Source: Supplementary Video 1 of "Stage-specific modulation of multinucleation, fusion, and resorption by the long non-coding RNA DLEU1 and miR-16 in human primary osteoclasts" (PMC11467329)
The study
The authors grow osteoclasts, the cells that resorb bone, from CD14+ blood monocytes of male donors aged 50-65, using M-CSF and RANKL. They change the levels of the long non-coding RNA DLEU1 or the microRNA miR-16 and study cell fusion and bone resorption.

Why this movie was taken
It illustrates the bone resorption assay. Mature osteoclasts were detached, labelled with SiR-actin (F-actin) and reseeded on thin bone slices whose surface was labelled with rhodamine. Red is most likely the rhodamine bone label and cyan the actin label, with white where both are bright; the colour key is not stated. Places where labelled collagen has been removed lose the rhodamine signal and look dark. Single panel, confocal, 10x objective. Recordings in this series ran for 3 uninterrupted days; the frame interval, scale and exact span of this file are not given. The treatment and donor are not stated; the cells may be untransfected or control.

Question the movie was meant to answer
How do individual osteoclasts behave on the bone over time, and where, when and in what shape, if at all, is the labelled bone surface removed?

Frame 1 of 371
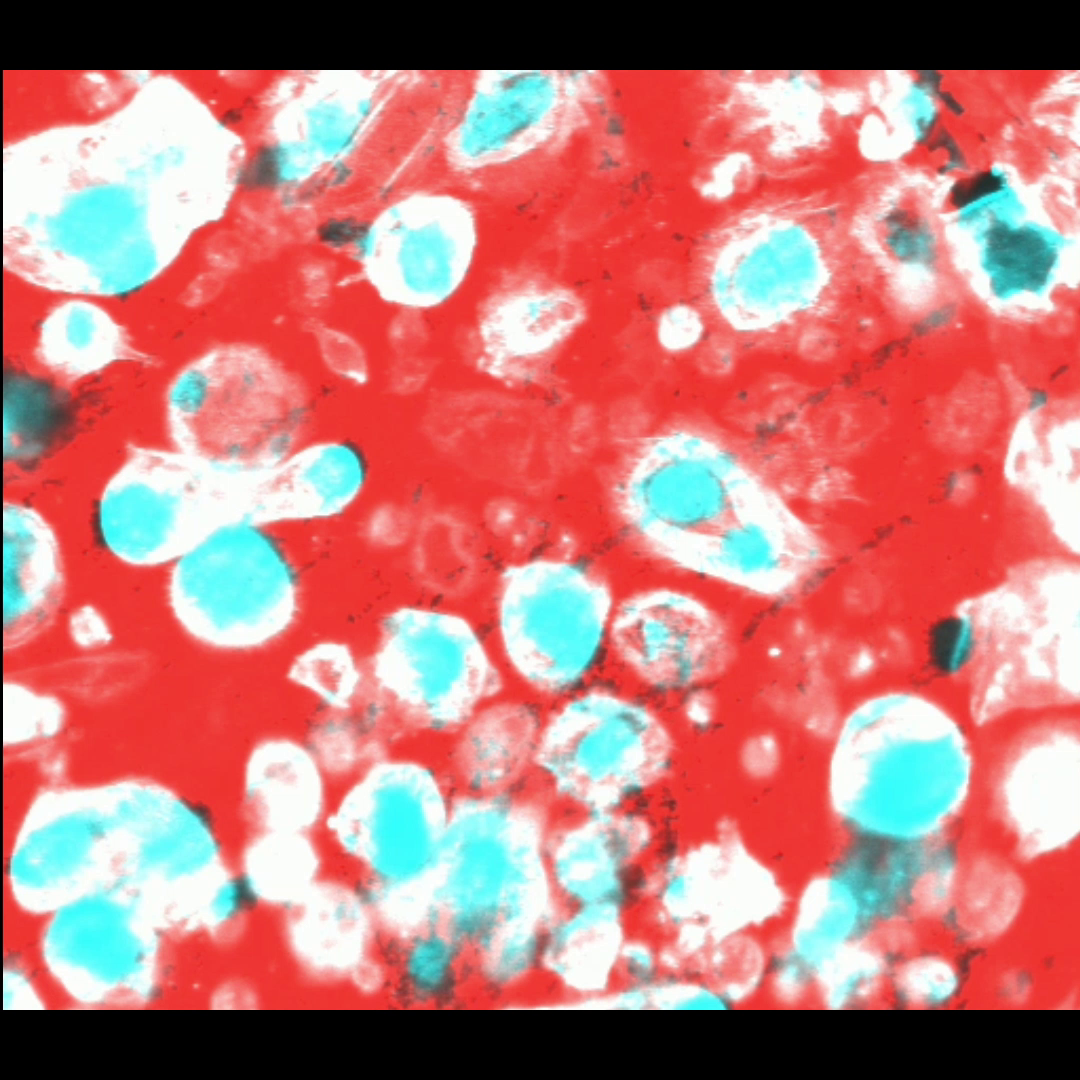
Osteoclasts are multinucleated cells made by fusion of monocyte-lineage precursors. From other work, an osteoclast resorbs by pressing a ring of F-actin against the bone to seal off a compartment, then secreting acid to dissolve mineral and cathepsin K to digest collagen. It may stay put and dig a round pit, or resorb while moving sideways and cut a trench. Rhodamine on the bone surface makes this visible, because label disappears where collagen is removed, while SiR-actin shows the cell responsible.

Resorption is already under way in this first frame. Many large, actin-rich osteoclasts cover patches where actin signal remains but rhodamine is missing, flanked by cytoplasm over still-labelled bone. The branched cell group in the close-up has several such patches, one at each rounded end, suggesting more than one resorption site. Thick cell bodies might also mask some rhodamine, but dark, exposed bone beside several cells, including narrow crescents along rounded cell edges, supports real removal, probably by cells that have since shifted. Smaller, dimmer cells lie over intact label and are probably unfused or less active. The thin dark streaks across open bone are more likely surface grooves or preparation marks than osteoclast trenches. Whether each site will deepen or lengthen cannot be told yet.

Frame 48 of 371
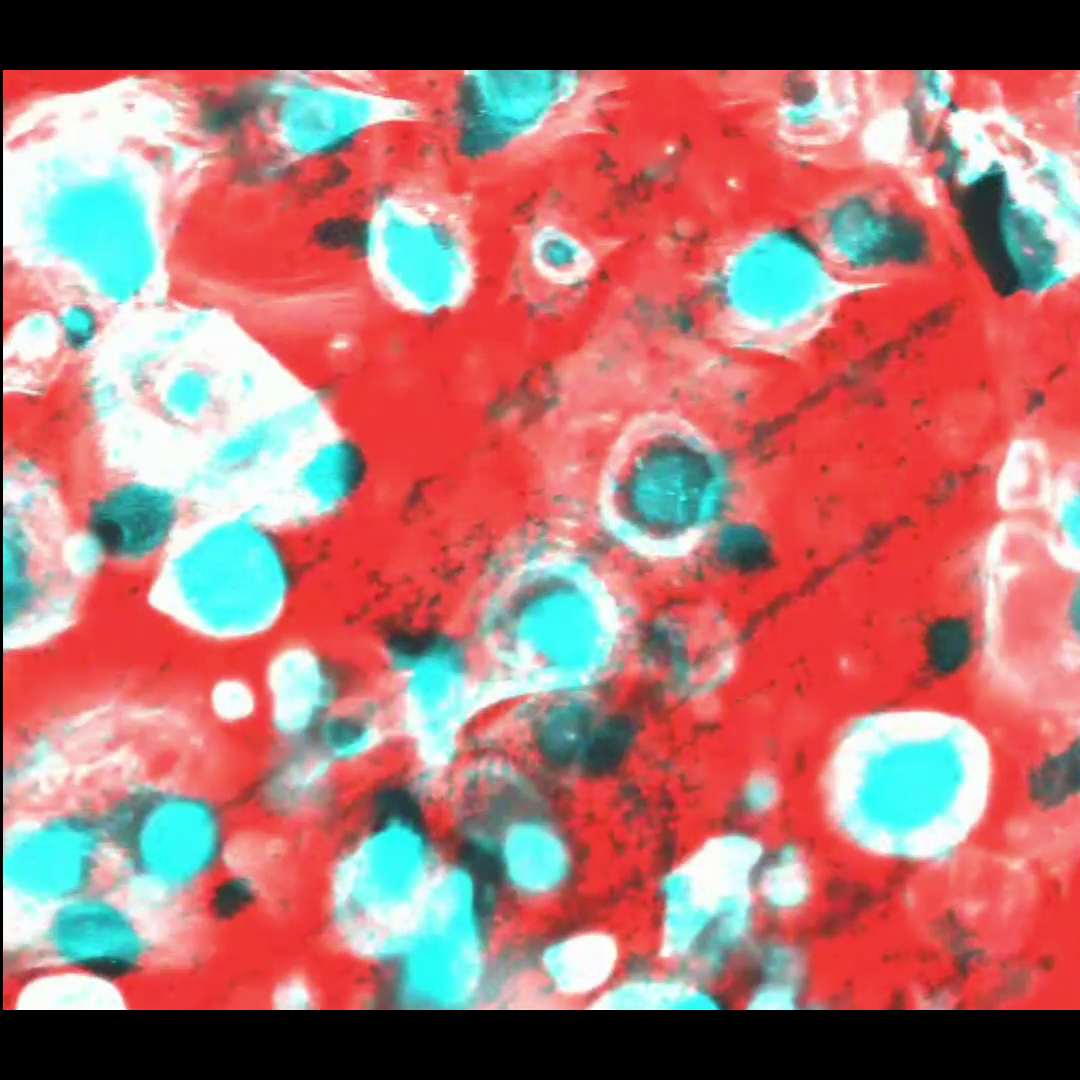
Osteoclasts are clearing collagen beneath themselves as well as leaving some sites. Label stays visible under spread cytoplasm, so its loss can be followed under the cells: the round cell below the branched group stays put while its label-free patch grows by about half. Departures then expose bare floors matching such patches, which argues against masking. The elongated osteoclast gives up the smaller of its two sites early, leaving a round dark pit, but keeps the larger one inside an actin ring. The abandoned pit near the right edge changes little, as expected if digestion needs a cell sealed on top.

The branched group uncovers its right-hand pit, then its left-hand one, while its cytoplasm and the round ringed neighbour above come to share one outline, possibly by fusion. Actin later returns to the right-hand pit, so cells can revisit old sites. The central osteoclast stays on its pit but reaches toward one a neighbour vacated.

At far upper right, a cell's actin-rich front slides sideways, but label was already missing beneath it and the cleared area grows only by about a quarter, so the long dark slot is mostly uncovered floor. The large round osteoclast at lower right stays put over a cleared patch that keeps its size.

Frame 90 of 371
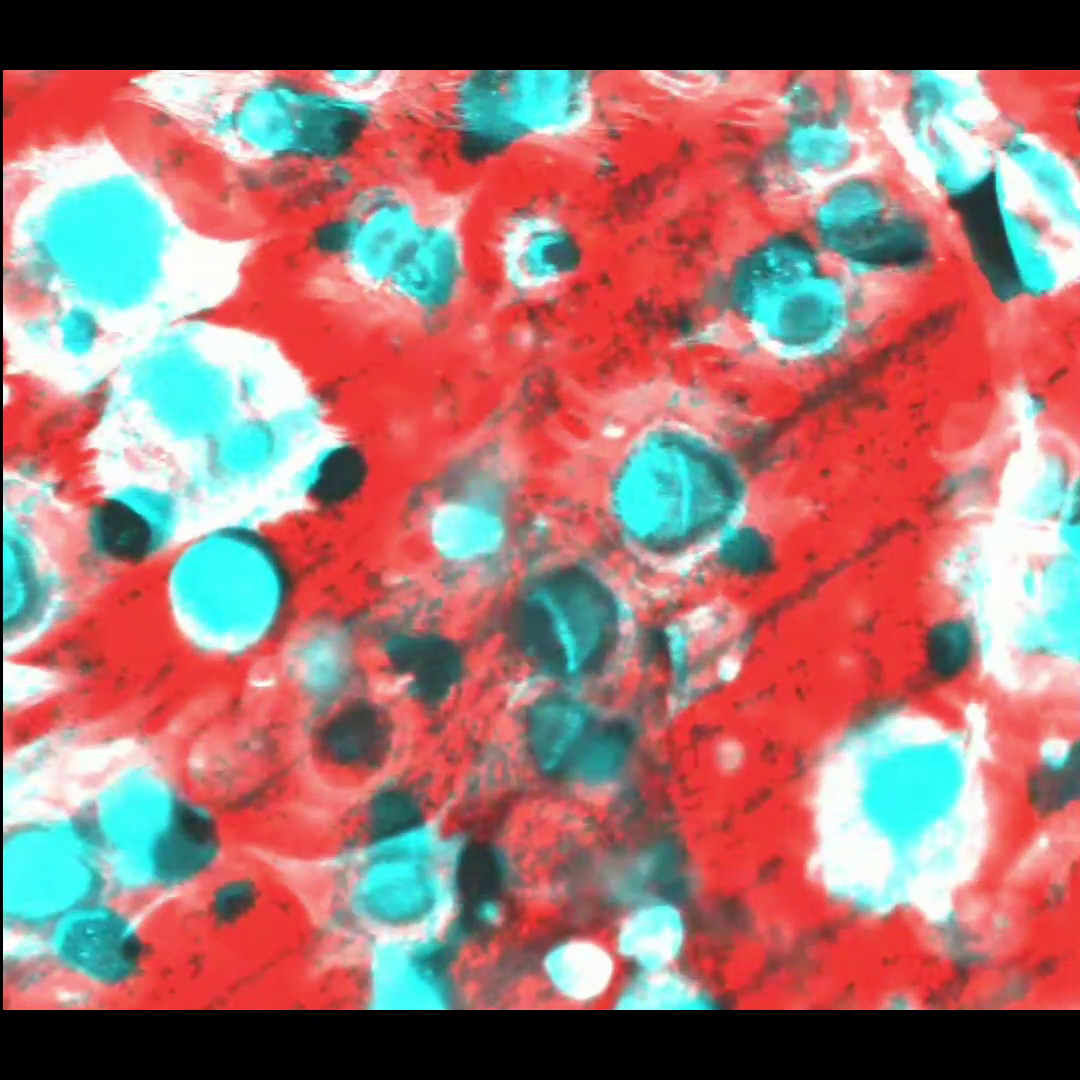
Osteoclasts are now regrouping: several move off finished sites while fresh removal begins beneath others. Beside the central pit, a bright body contracts and pulls away as one compact round cell, perhaps a separate cell or part of the central osteoclast retracting. A thin, actin-poor sheet stays behind, continuous from the central pit toward the lower left. There a small label-free spot, already present at frame 48, gains a faint actin ring around frame 75 and then widens, good evidence of new collagen loss. One spread osteoclast may serve both sites; in other recordings roughly a third of osteoclasts made several pits, separated by migration or spreading (PMC5482982). Thin arcs cross the central pit and its neighbours, probably a cell margin or a rebuilding sealing zone.

The small ringed cell near the top slides aside and exposes its own round pit, so small cells can resorb too. At upper right, an osteoclast steps sideways behind a ring, and the edge of the label-free area moves with it: resorption parallel to the surface.

The branched osteoclast leaves its right-hand pit as label-free patches enlarge beneath its body, another site where removal proceeds under a cell. The vacated right-edge pit remains stable.

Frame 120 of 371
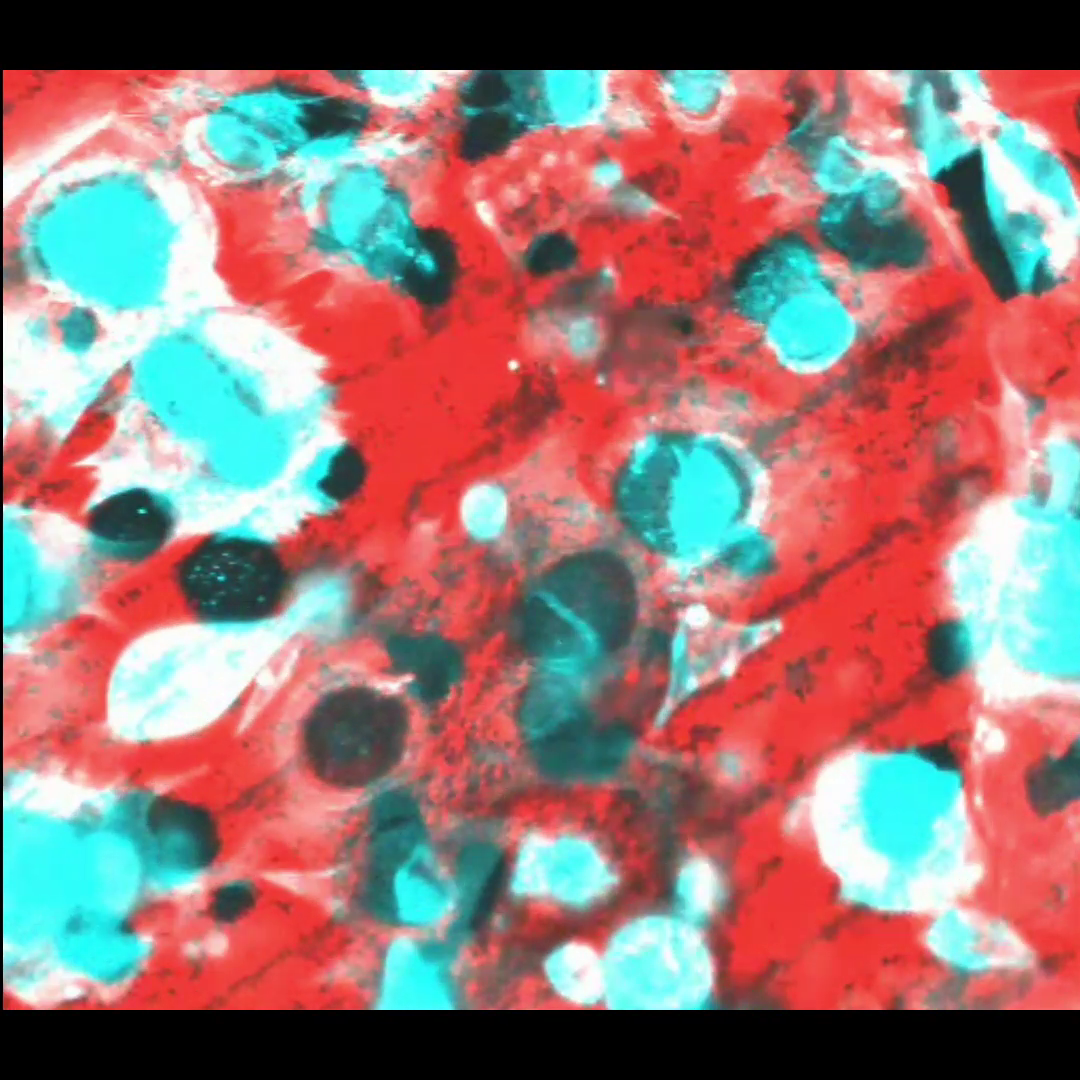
Osteoclasts are switching between digging and moving, and the clearest case is the round cell just below the branched osteoclast. It slides off its site in the first half of this interval, uncovering a round, label-free pit that nearly matches its former outline. The pit had widened under it and stops widening once it leaves. Over intact bone the cell stretches into a teardrop, probably because its sealing zone has come apart and it has polarised to migrate. Actin specks left in the pit may be podosome or membrane remnants.

The new disc at lower left expands about threefold in area inside its faint ring, with only a brief central flare of actin, so collagen removal does not require the brightest cells. Beneath the branched osteoclast, two label-free patches join into one oblong that keeps growing.

Right of centre, bright actin gathers on the far side of its pit and the cleared edge starts to follow, probably a pit turning into a trench; in other recordings this happens without the sealing zone coming apart (PMC5482982). The large lower-right osteoclast does likewise: its cleared patch, so far constant, extends by about a quarter in one direction, while a dark crescent opens at the opposite end.

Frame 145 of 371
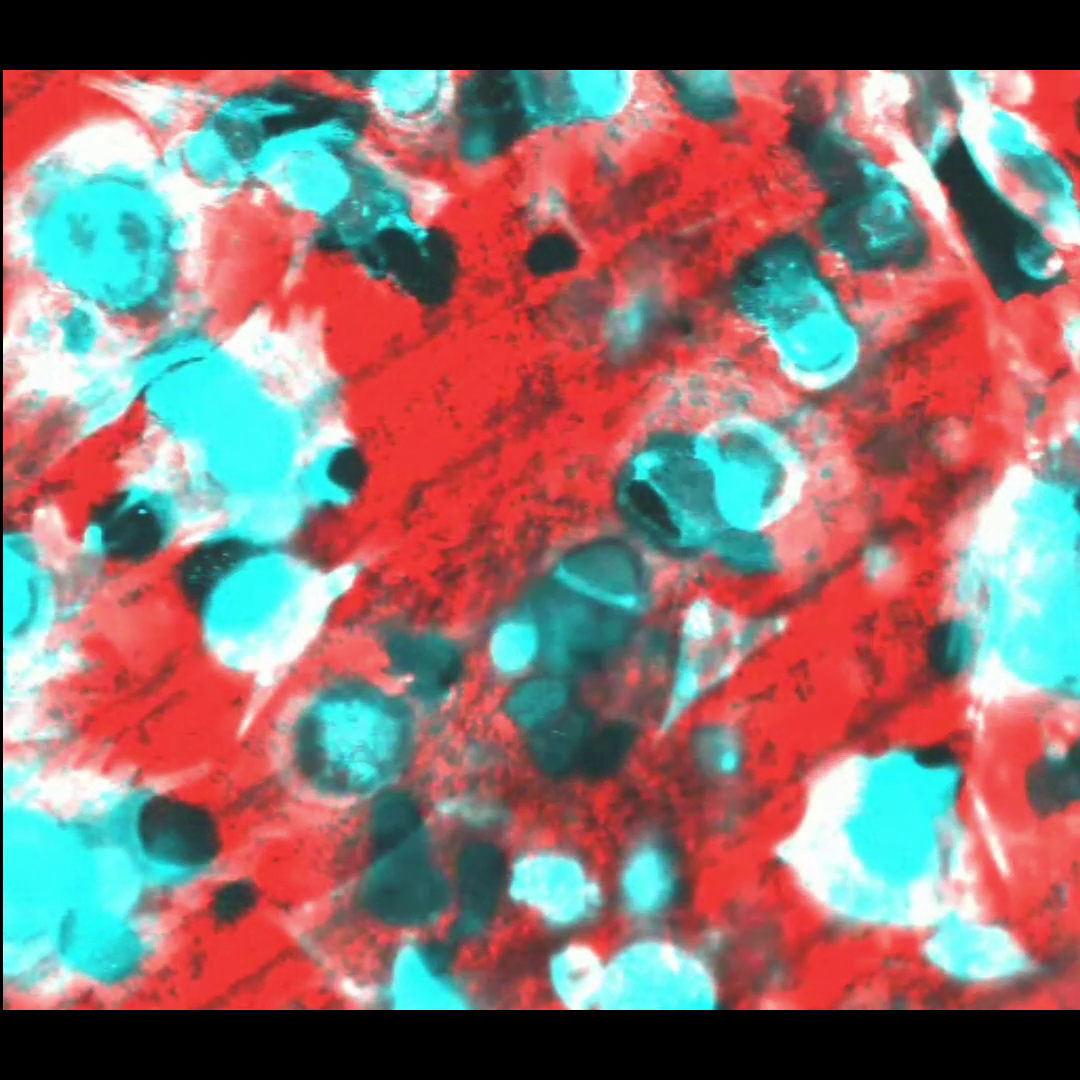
Osteoclasts are rebuilding actin at used sites while others push into fresh bone. In the young lower-left pit, thin actin strands gather near the middle midway through the interval, then fill most of the floor. The pit widens more slowly meanwhile, so this may be reorganisation, or ruffled-border actin rising as the cavity deepens, which other recordings of pit-forming osteoclasts show (PMC5482982).

The teardrop osteoclast does not migrate away as I suggested: late in the interval it rounds up and slides back over part of its own pit, trailing thin processes. Right of centre, the actin-rich body shifts off its pit's old end, exposing a dark slot behind, while the cleared edge ahead of it advances by about a third of a pit width. That is sideways resorption. The cavity under the lower-right osteoclast lengthens too, still beneath the cell.

The branched osteoclast and the large upper-left osteoclast, which it had been touching, draw apart, revealing label and a bare slit between them. Spread cytoplasm therefore does not itself remove collagen, and those two had only been in contact. A small round cell crosses labelled bone beside the central pit without leaving a dark track, so it moves without detectable resorption.

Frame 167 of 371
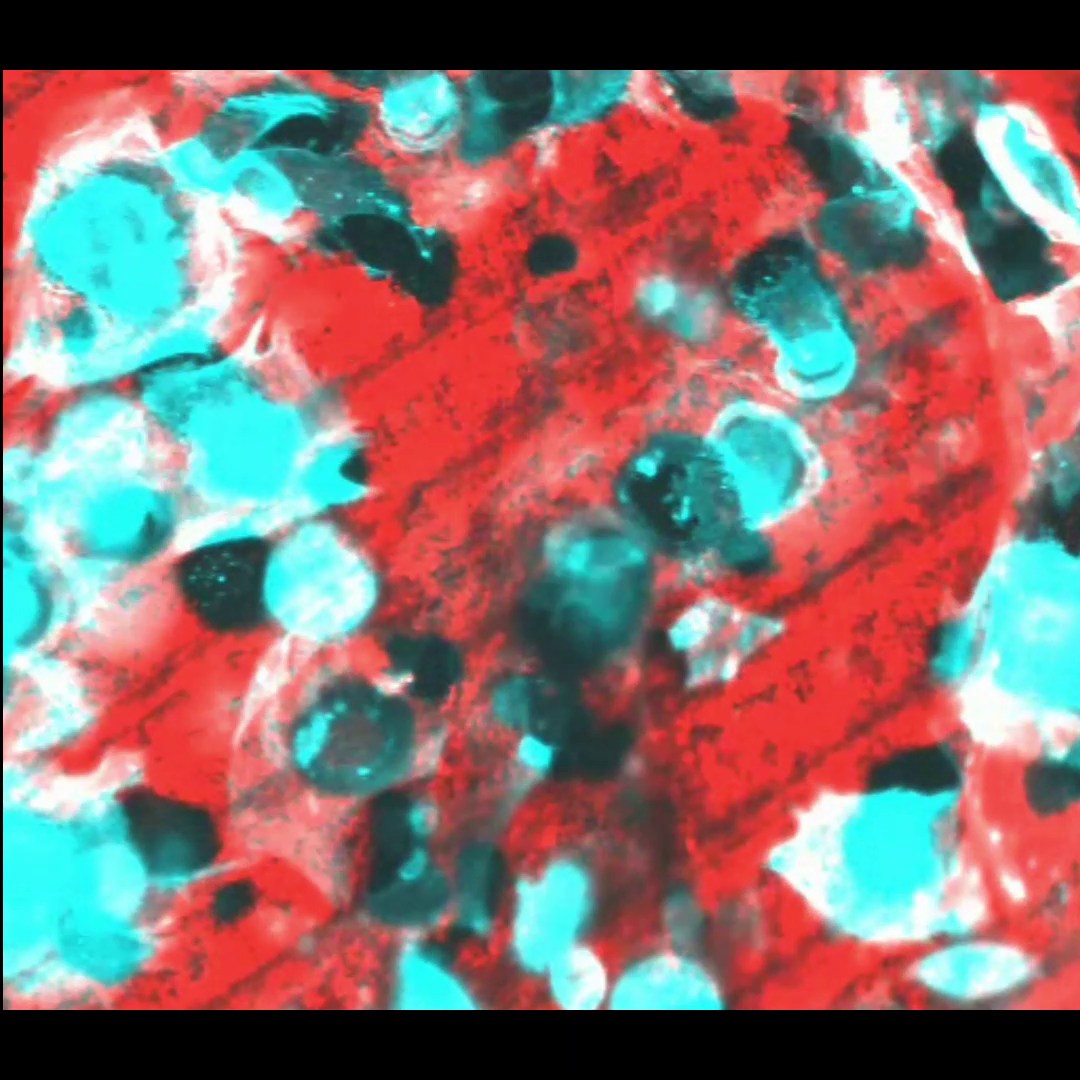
Osteoclasts are dismantling actin at some sites while sideways resorption spreads at others. In the young lower-left pit, the actin filling the floor condenses into a patch, then a crescent, and finally breaks into pieces along the rim while a thin sheet of cytoplasm spreads over nearby labelled bone, so the cell has probably paused digging. Faint label shows at the pit's centre, where the floor looked darker around frame 130; it more likely sits in the overlying cell than in uncleared bone.

The former teardrop osteoclast leaves its pit again and rounds up beside it. The left-hand pit of the branched osteoclast, bare until about frame 154, is covered by a pale cell body arriving from the left, which then touches the branched osteoclast.

Right of centre, the ringed front and the cleared edge advance together. Under the lower-right osteoclast the cavity grows by about a quarter at its far end while the cell's rear pulls back, widening the bare floor: a second trench in progress. Near the top, strips cleared by two osteoclasts run together.

The small round cell reaches the upper edge of the central pit, where the arc gives way to diffuse actin and label loss spreads outward. Near the bottom, two compact cells meet and become one elongated body, possibly by fusion, although overlap remains possible.

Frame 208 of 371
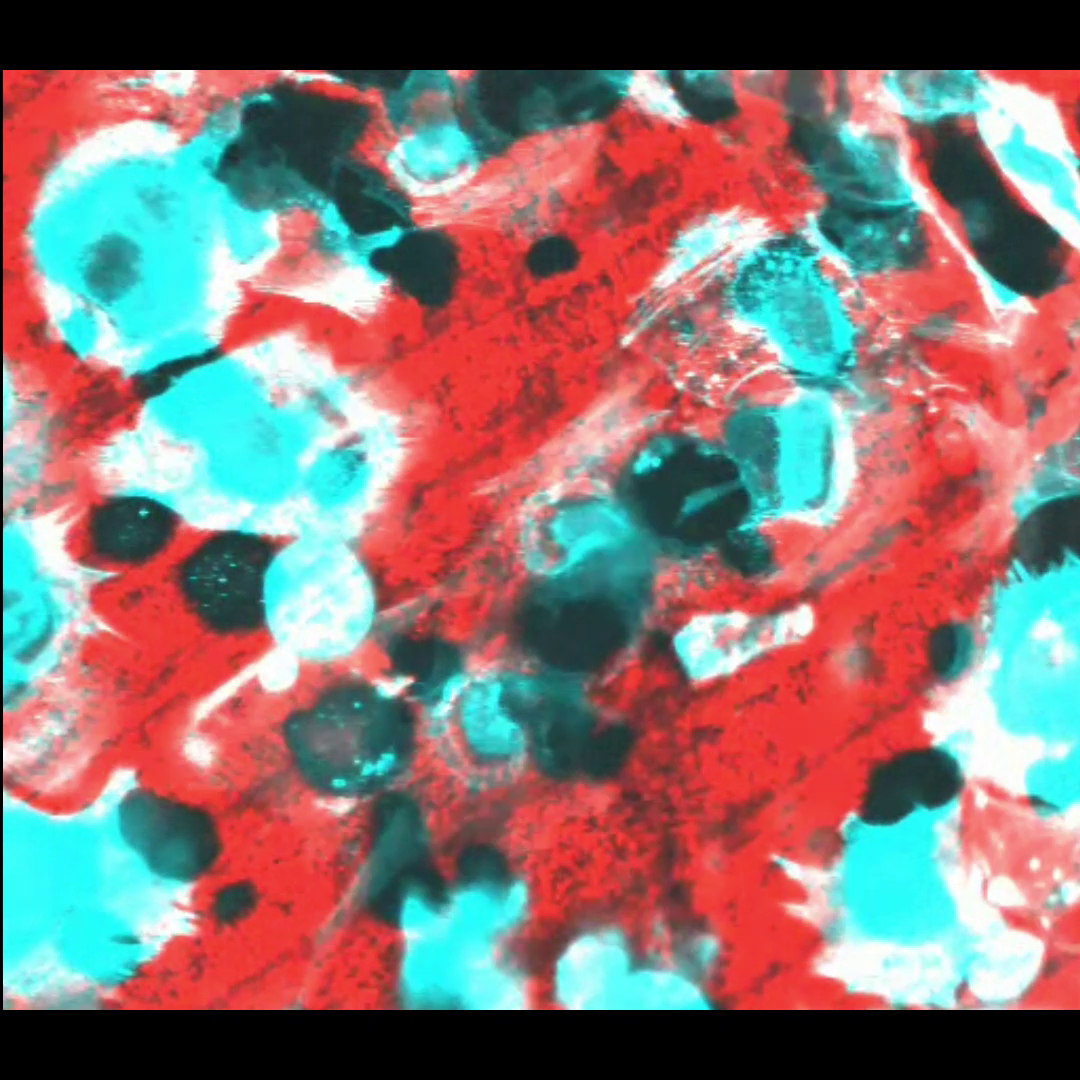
Osteoclasts are extending cavities sideways while touching neighbours separate. The pale body over the left-hand pit parts from the branched osteoclast early, opening a strip of intact label between them; it withdraws, and actin then drains steadily from that pit until it lies bare. It behaves as a separate cell that had only touched. The main body rounds into a broad disc that ends with a spiky fringe, probably adhesive protrusions or retraction fibres.

Right of centre, the osteoclast's ringed front advances as a steep actin band, leaving label-free floor behind it and the original pit almost empty. The lower-right osteoclast keeps cutting as well, its cavity now two to three times its starting size. The neighbour above the right-of-centre cell has stopped: its cleared edge, which had crept sideways until about frame 180, stays still as its compact front breaks up, patchy actin refills the cavity and a thin fibrous sheet spreads over labelled bone.

Late on, ringed actin appears beside the central pit and beside one below it. Beside the central pit the cleared edge has been moving outward through the interval, and label is missing inside both rings, so these are probably working sealing zones. The young lower-left pit is largely stripped of actin, keeping faint central label.

